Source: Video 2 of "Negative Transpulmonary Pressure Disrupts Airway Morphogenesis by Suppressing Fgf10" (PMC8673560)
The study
The authors dissect lungs from embryonic day 12.5 CD1 mice, tie off the trachea with a fine suture, and culture the explants under different heights of medium to test how pressure across the airway wall affects branching.

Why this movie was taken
It is a check of the suturing method. Lungs with open or sutured tracheae were placed on membranes at an air-liquid interface to immobilize them, and 1 µm fluorescent beads were injected into the left and right distal-most buds. Filming began immediately, and all recordings were made within 15 min of injection. The file has no descriptive caption; the visible knotted dark thread indicates the sutured case. Grey is transmitted light; red is presumably the beads. Single panel. The printed clock runs from 00:00 to 01:40, most likely min:s (about 5 s per frame), though units are not printed. No scale bar is given.

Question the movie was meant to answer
Where are the injected beads relative to the suture, and do they move during the recording?

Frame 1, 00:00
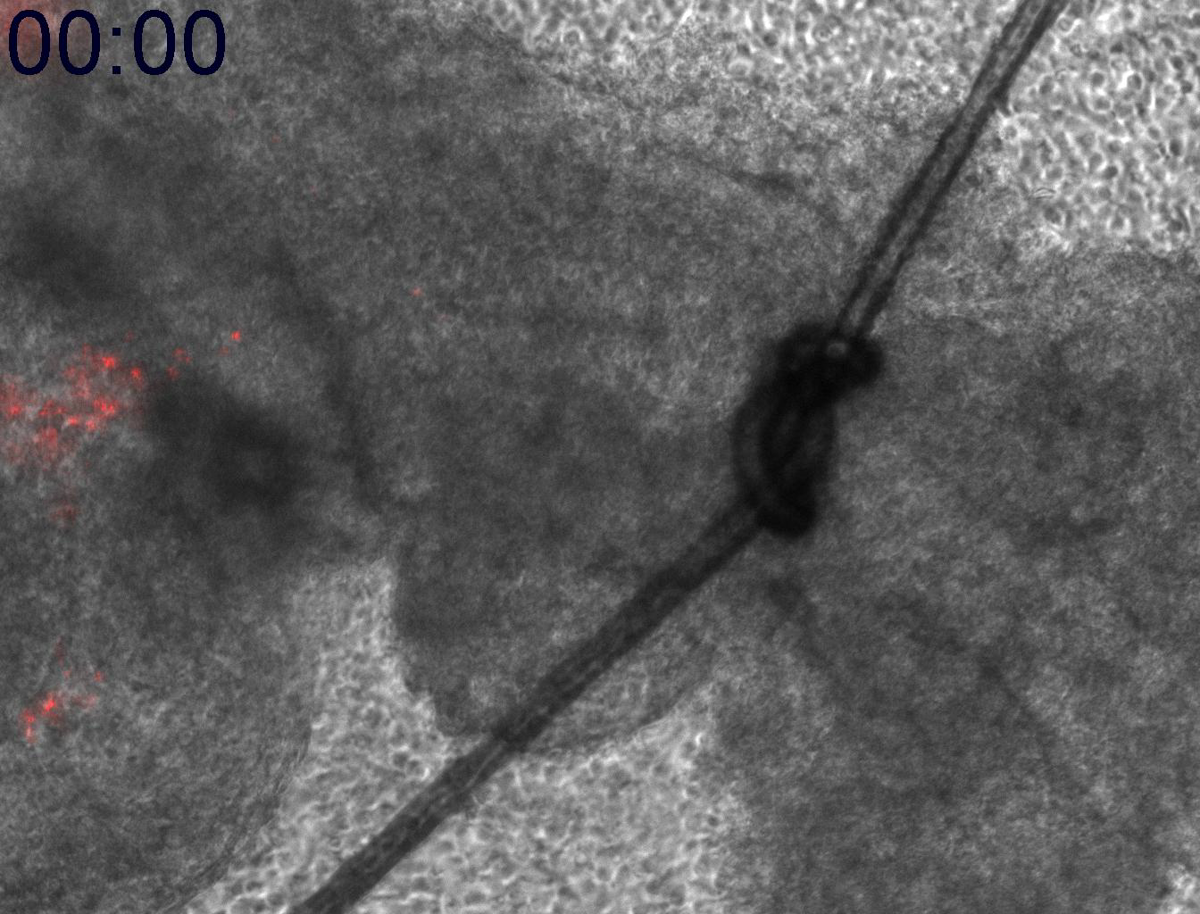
This is an embryonic day 12.5 mouse lung, a branching epithelial tube wrapped in mesenchyme, with the trachea leading away from the lobes. At this stage the airway holds liquid rather than air. From other work, the epithelium secretes chloride and water follows it into the lumen (PMC9901166), while early airway smooth muscle contracts and pushes the liquid back and forth (PMC4493131). An open trachea lets liquid leave, whereas a tight ligature should trap it and allow pressure across the airway wall to build. The 1 µm beads are passive tracers. In the companion lung with no thread in view they line the tracheal lumen and heap at its mouth, already in place when filming starts, so where beads lie says more about the seal than whether they stream.

Here the knot cinches the tissue, probably across the trachea, though the dense explant hides the lumen. The beads lie well to one side, presumably the lung side, in two main clusters. A short row trails from the larger cluster toward the knot: a small group, an isolated bead, then one or two faint beads about halfway. None is visible at the knot or beyond it. That fits a closed airway, but beads might not have travelled that far, might be lodged in tissue, or might be too dim to register. A single frame cannot show whether the liquid is moving.

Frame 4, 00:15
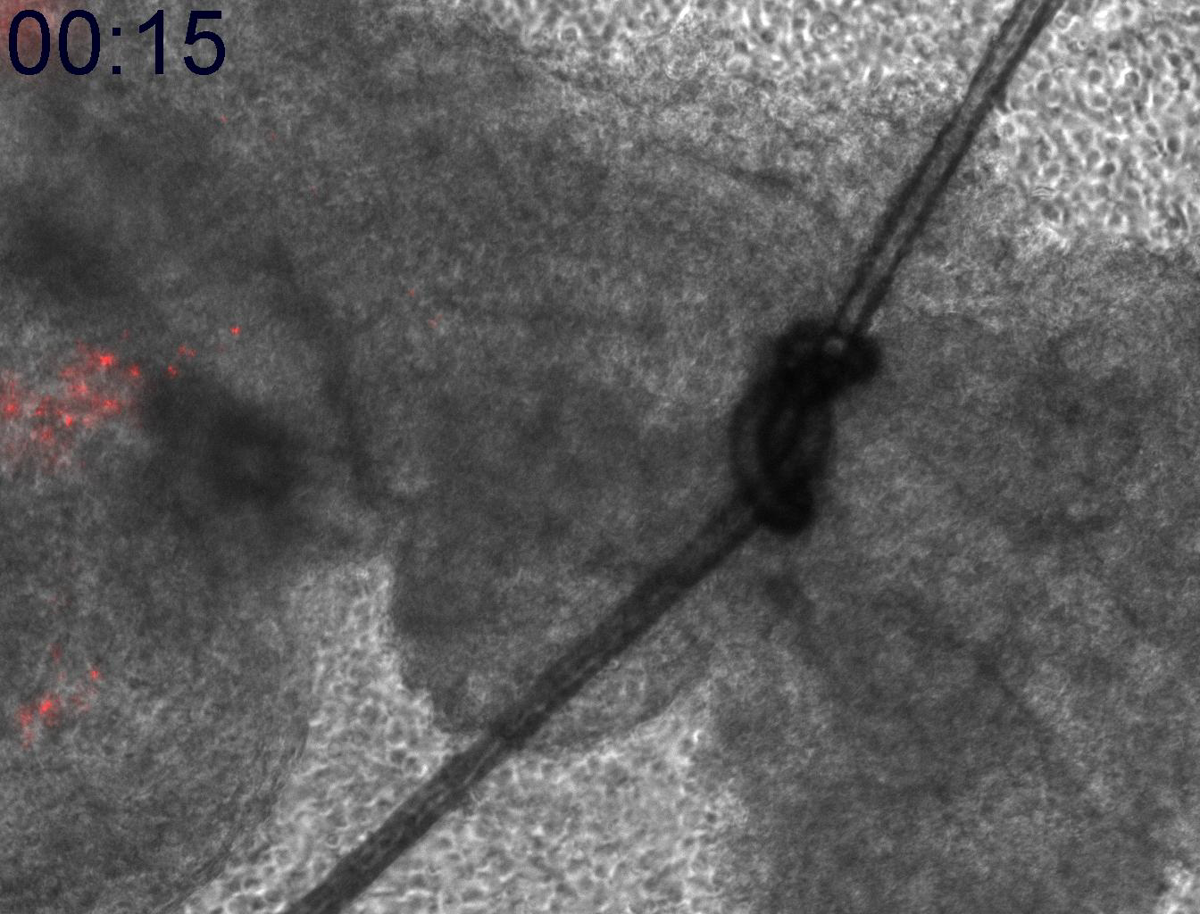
Liquid inside this lung is probably moving from one airway toward another, across rather than along the way to the suture. A loose group of beads just below the larger cluster at 00:00 heads toward the smaller cluster. It has started by 00:05, and at 00:10 and 00:15 only fainter spots lie progressively farther along the same line, about two and a half thread widths from the start. The explant drifts only a small fraction of that. Brownian motion would scatter beads rather than carry a group one way, so luminal flow fits best, perhaps pressure from the injection evening out between branches. The group dims on the way, so separate beads passing through focus in turn are not excluded.

The two main clusters otherwise keep their places, which liquid-borne beads without an exit or beads lodged in tissue could both do. The isolated bead toward the knot dims slightly, and a faint spot nearer the suture brightens, neither with clear transport. No bead appears at or beyond the knot, so the movement looks like redistribution rather than export, though that does not prove the ligature tight. The lobe margins hold their shape, so I see no airway contraction pushing the liquid.

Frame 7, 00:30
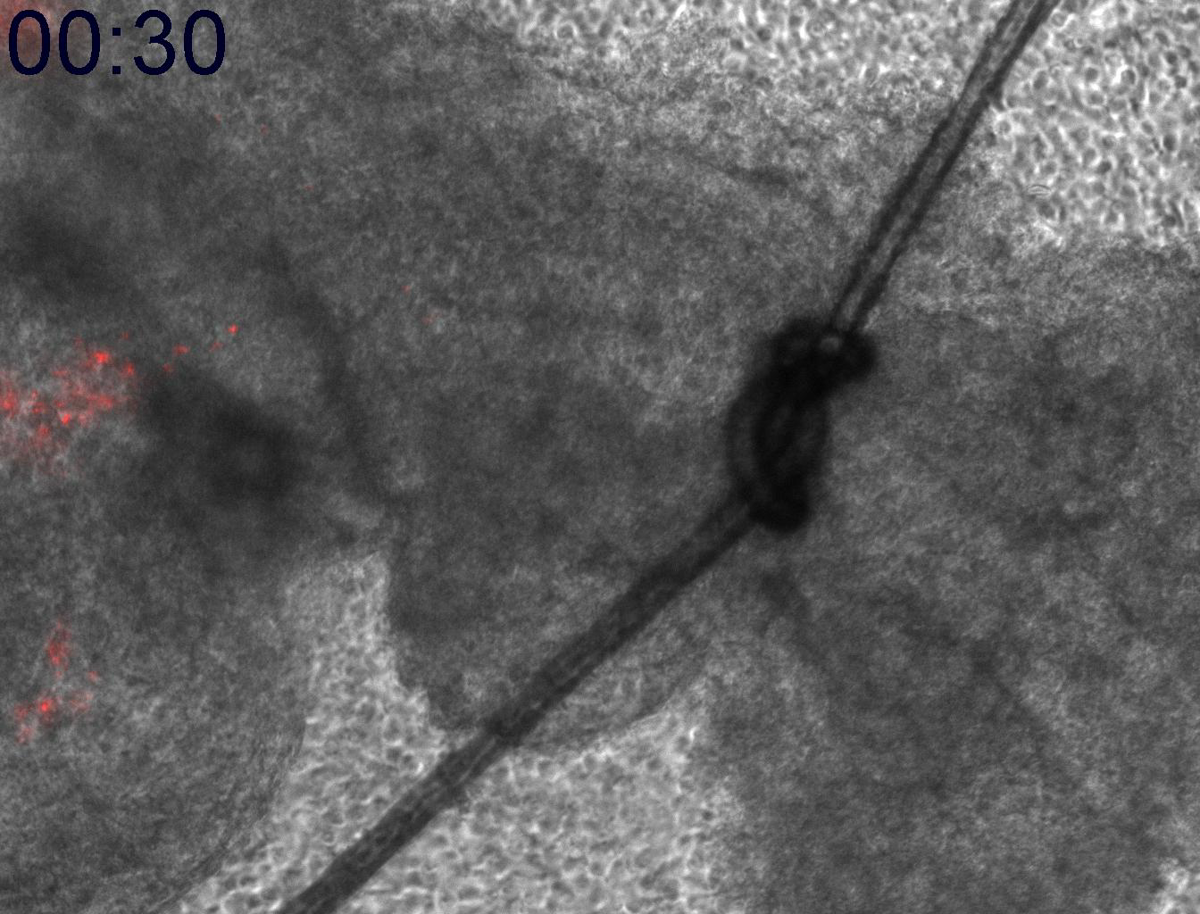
The bead group travelling between airways seems to arrive beside the smaller cluster and slow down. By 00:20 an elongated patch has brightened just beyond that cluster, where only a faint spot lay before. It lies on the line the fading group was following, about as far along as that group should have come. By 00:25 and 00:30 it is brighter still and creeping on toward the cluster, at roughly a quarter of its earlier pace. Many beads moving together in one direction suggest liquid carrying them into a branch of this lobe, where they slow, perhaps because the branch ends blindly or because the pressure difference behind the flow is fading. The brightening itself probably means that beads have come back into focus. These beads, at least, are therefore probably free in liquid rather than lodged in tissue. I see no lobe margin pulling in, so muscle contraction as the cause remains a guess.

The larger cluster largely keeps its pattern and shifts with the knot, so the whole explant is drifting slightly. The faint beads nearest the suture drift with it too, and none reaches the knot or lies beyond it. Local movement without export fits a sealed trachea, but does not prove it.

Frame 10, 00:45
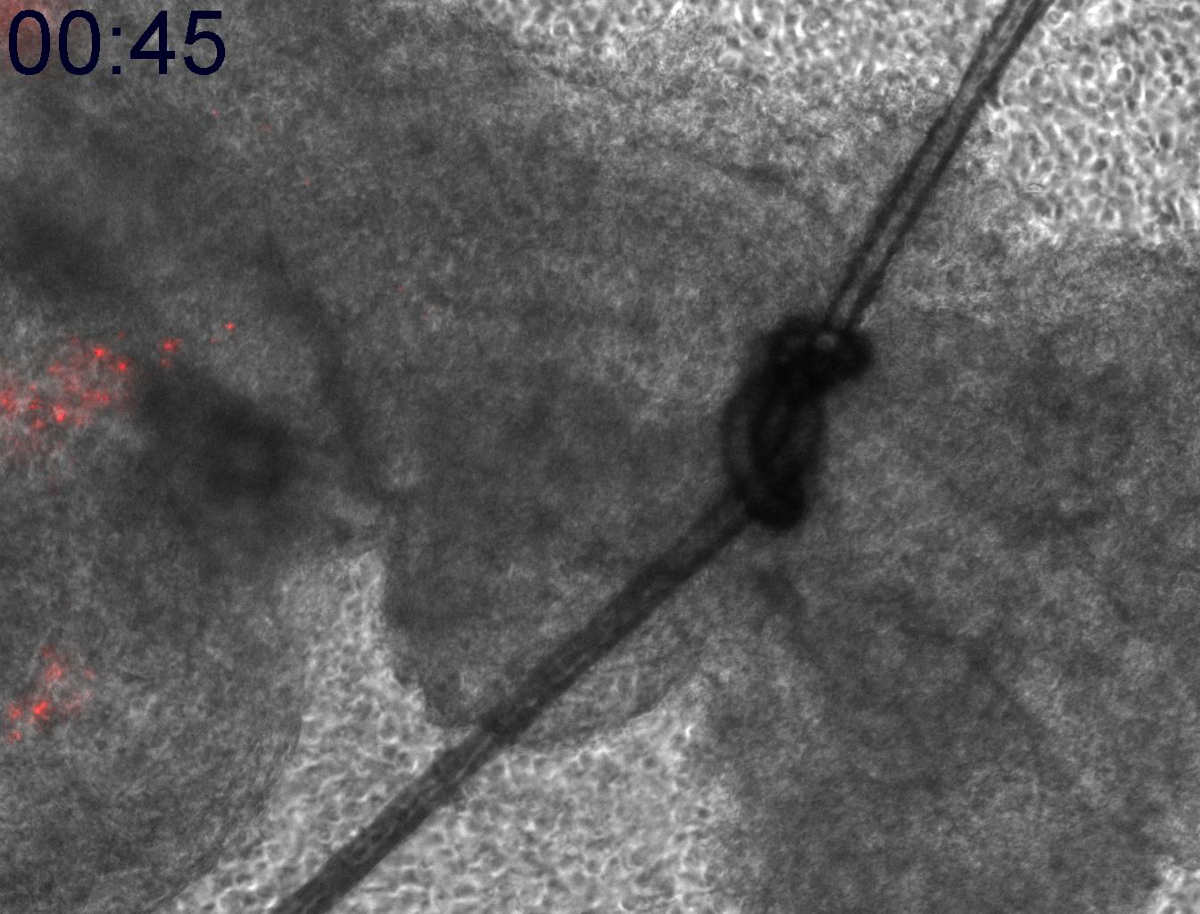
The travelling beads close in on the smaller cluster and keep slowing, so liquid is still being shifted into this part of the lung but ever more weakly. The elongated patch compacts by 00:35 as it moves on in the same direction as before, then by 00:45 it has loosened into spots lying against the cluster, while one fainter bead at its trailing side stays put. That advance clearly exceeds the explant's slight drift, as judged from the knot, and it does not head toward the suture. Beads carried within a lumen explain this better than beads lodged in tissue, though some of the change could be beads passing through focus. A steady one-way approach argues against liquid rocking to and fro.

The larger cluster mostly holds its pattern, with a few beads sharpening as others blur. The isolated bead and the faint ones nearest the suture largely follow the drift, and none appears at or beyond the knot. The liquid thus seems to be redistributed rather than exported, as expected behind a closed trachea. Pressure left from the injection, relaxing between branches, would fit a flow that fades like this. Smooth muscle could also drive it, but I see no lobe margin contracting.

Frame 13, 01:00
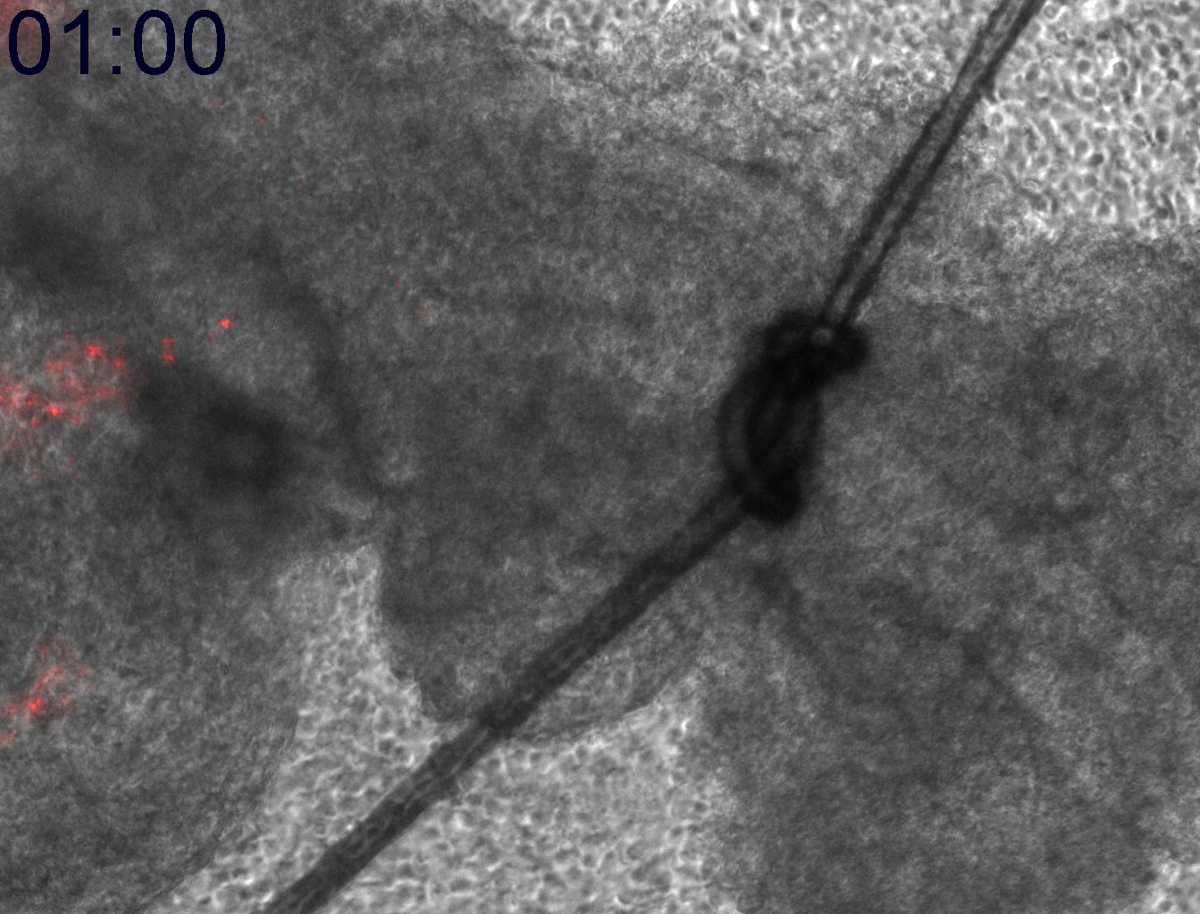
The lung's liquid is quieter over these 15 s: the patch that was approaching the smaller cluster covers only a last short distance and merges with it, and nothing is being carried toward the trachea. Otherwise both bead clusters move by the same few pixels, in the same direction, as the knot and lobe margins, so the explant is drifting as a unit rather than an airway contracting. Within the smaller cluster, some beads dim while the brightest keeps its place. The small group beside the larger cluster now resolves into a pair, and the isolated bead nearby brightens again. These last changes fit small wobbles or passage through focus better than a current.

A sealed lumen whose pressures have evened out after injection would probably settle like this, though trapped or wall-bound beads would also look still. A very faint spot flickers near the faint bead on the way to the suture, but I see no bead travelling there. The knot and the tissue beyond remain free of visible beads, which supports retention without proving a tight seal.

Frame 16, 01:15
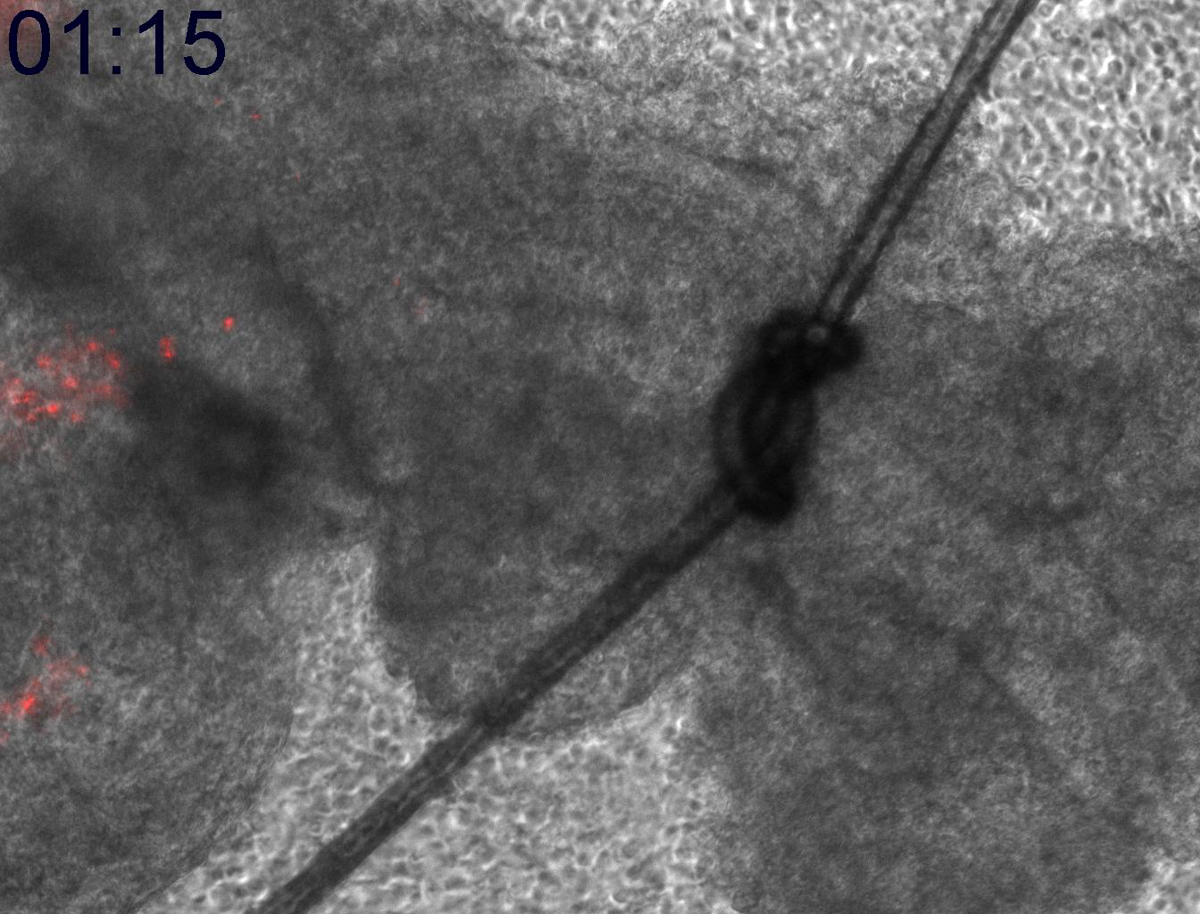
The lung still shows no bulk flow toward the trachea, but late in this interval a bead near the larger cluster begins to move on its own. The explant keeps drifting slightly as a unit: knot, lobe margins and most of the larger cluster shift together, and no margin pulls in as it would during a visible airway contraction. The exception is the isolated bead, which follows the drift until 01:10, then shifts a few pixels toward the suture, against the drift, by 01:15. The neighbouring pair moves slightly the same way. In water a 1 µm bead would wander about 2 µm along any direction in 5 s, but liquid from prenatal mouse lungs was measured at more than ten times the viscosity of water (PMC4493131), which would cut that to roughly half a micrometre. A tiny local flow is therefore plausible, although without a scale bar Brownian motion cannot be excluded.

Within the clusters, individual beads sharpen or fade, probably through focus changes. The faint beads nearest the suture make no clear advance, and none appears at or beyond the knot. Small local motion without export still favours retention, although liquid could be still even behind a leaky ligature.

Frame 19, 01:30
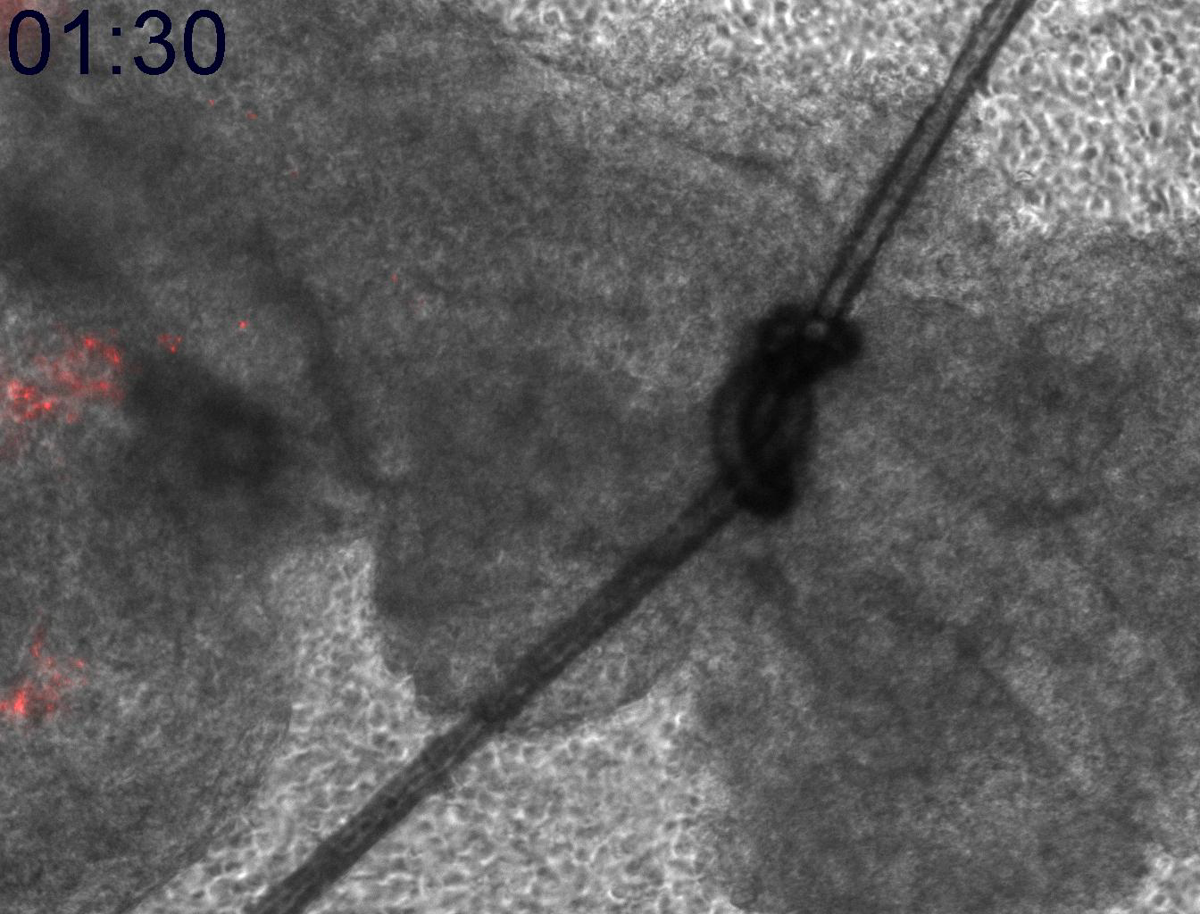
Liquid in part of this lung is probably still shifting, over a short distance and without a stream through the trachea. The isolated bead barely moves until 01:20, then jumps toward the suture by 01:25 and stays there at 01:30. The explant meanwhile drifts slightly the opposite way, so tissue drift cannot explain the jump. The neighbouring pair shifts the same way by less and opens into three spots, as a small local flow would produce. The jump continues the bead's step at 01:15 in the same direction. Brownian steps have no preferred direction, so two in a row this way make a weak current somewhat more likely, though without a scale bar they do not prove one.

The brightest spot in the smaller cluster instead moves slightly away from the suture relative to the surrounding tissue, so different branches do not share a common outflow. The faint beads nearest the knot only follow the drift, so they may be stuck. I see no margin contracting and no bead at or beyond the knot, which still favours retention.

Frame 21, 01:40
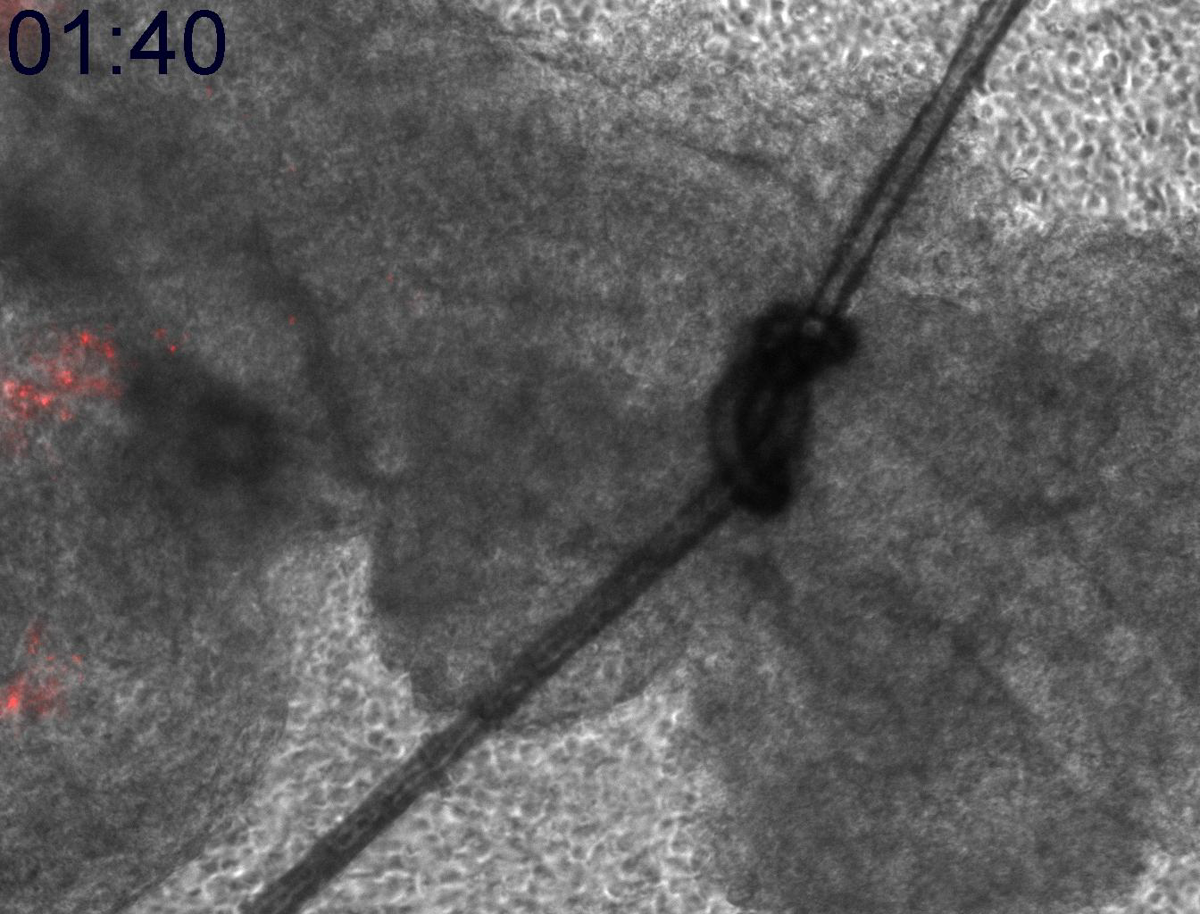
One bead gives the strongest hint yet that liquid in this part of the lung moves toward the trachea, though the suture is still not crossed. The isolated bead nearly holds its place until 01:35. By 01:40 that place is empty, and a dimmer bead sits nearer the knot, a little more than a thread's width away and roughly ten times farther than the explant drifts over this interval, against that drift. If it is the same bead, Brownian motion is a poor explanation, and a short pulse of luminal flow, in line with the bead's two earlier steps, would fit better. One bead leaving focus as another enters would look the same. Even this bead lies about ten thread widths short of the knot.

Nothing else joins a stream: the neighbouring pair, now three spots, spreads slightly, the clusters mostly follow the drift, and the faint beads nearest the suture only drift too. No lobe margin contracts, so the driving force is unseen. Over these 100 s the clearest transport was the earlier passage of a bead group from beside the larger cluster to the smaller one, a shift between airways rather than an exit. No bead appears at or beyond the knot. That supports retention behind the ligature, although a slow leak is not excluded.

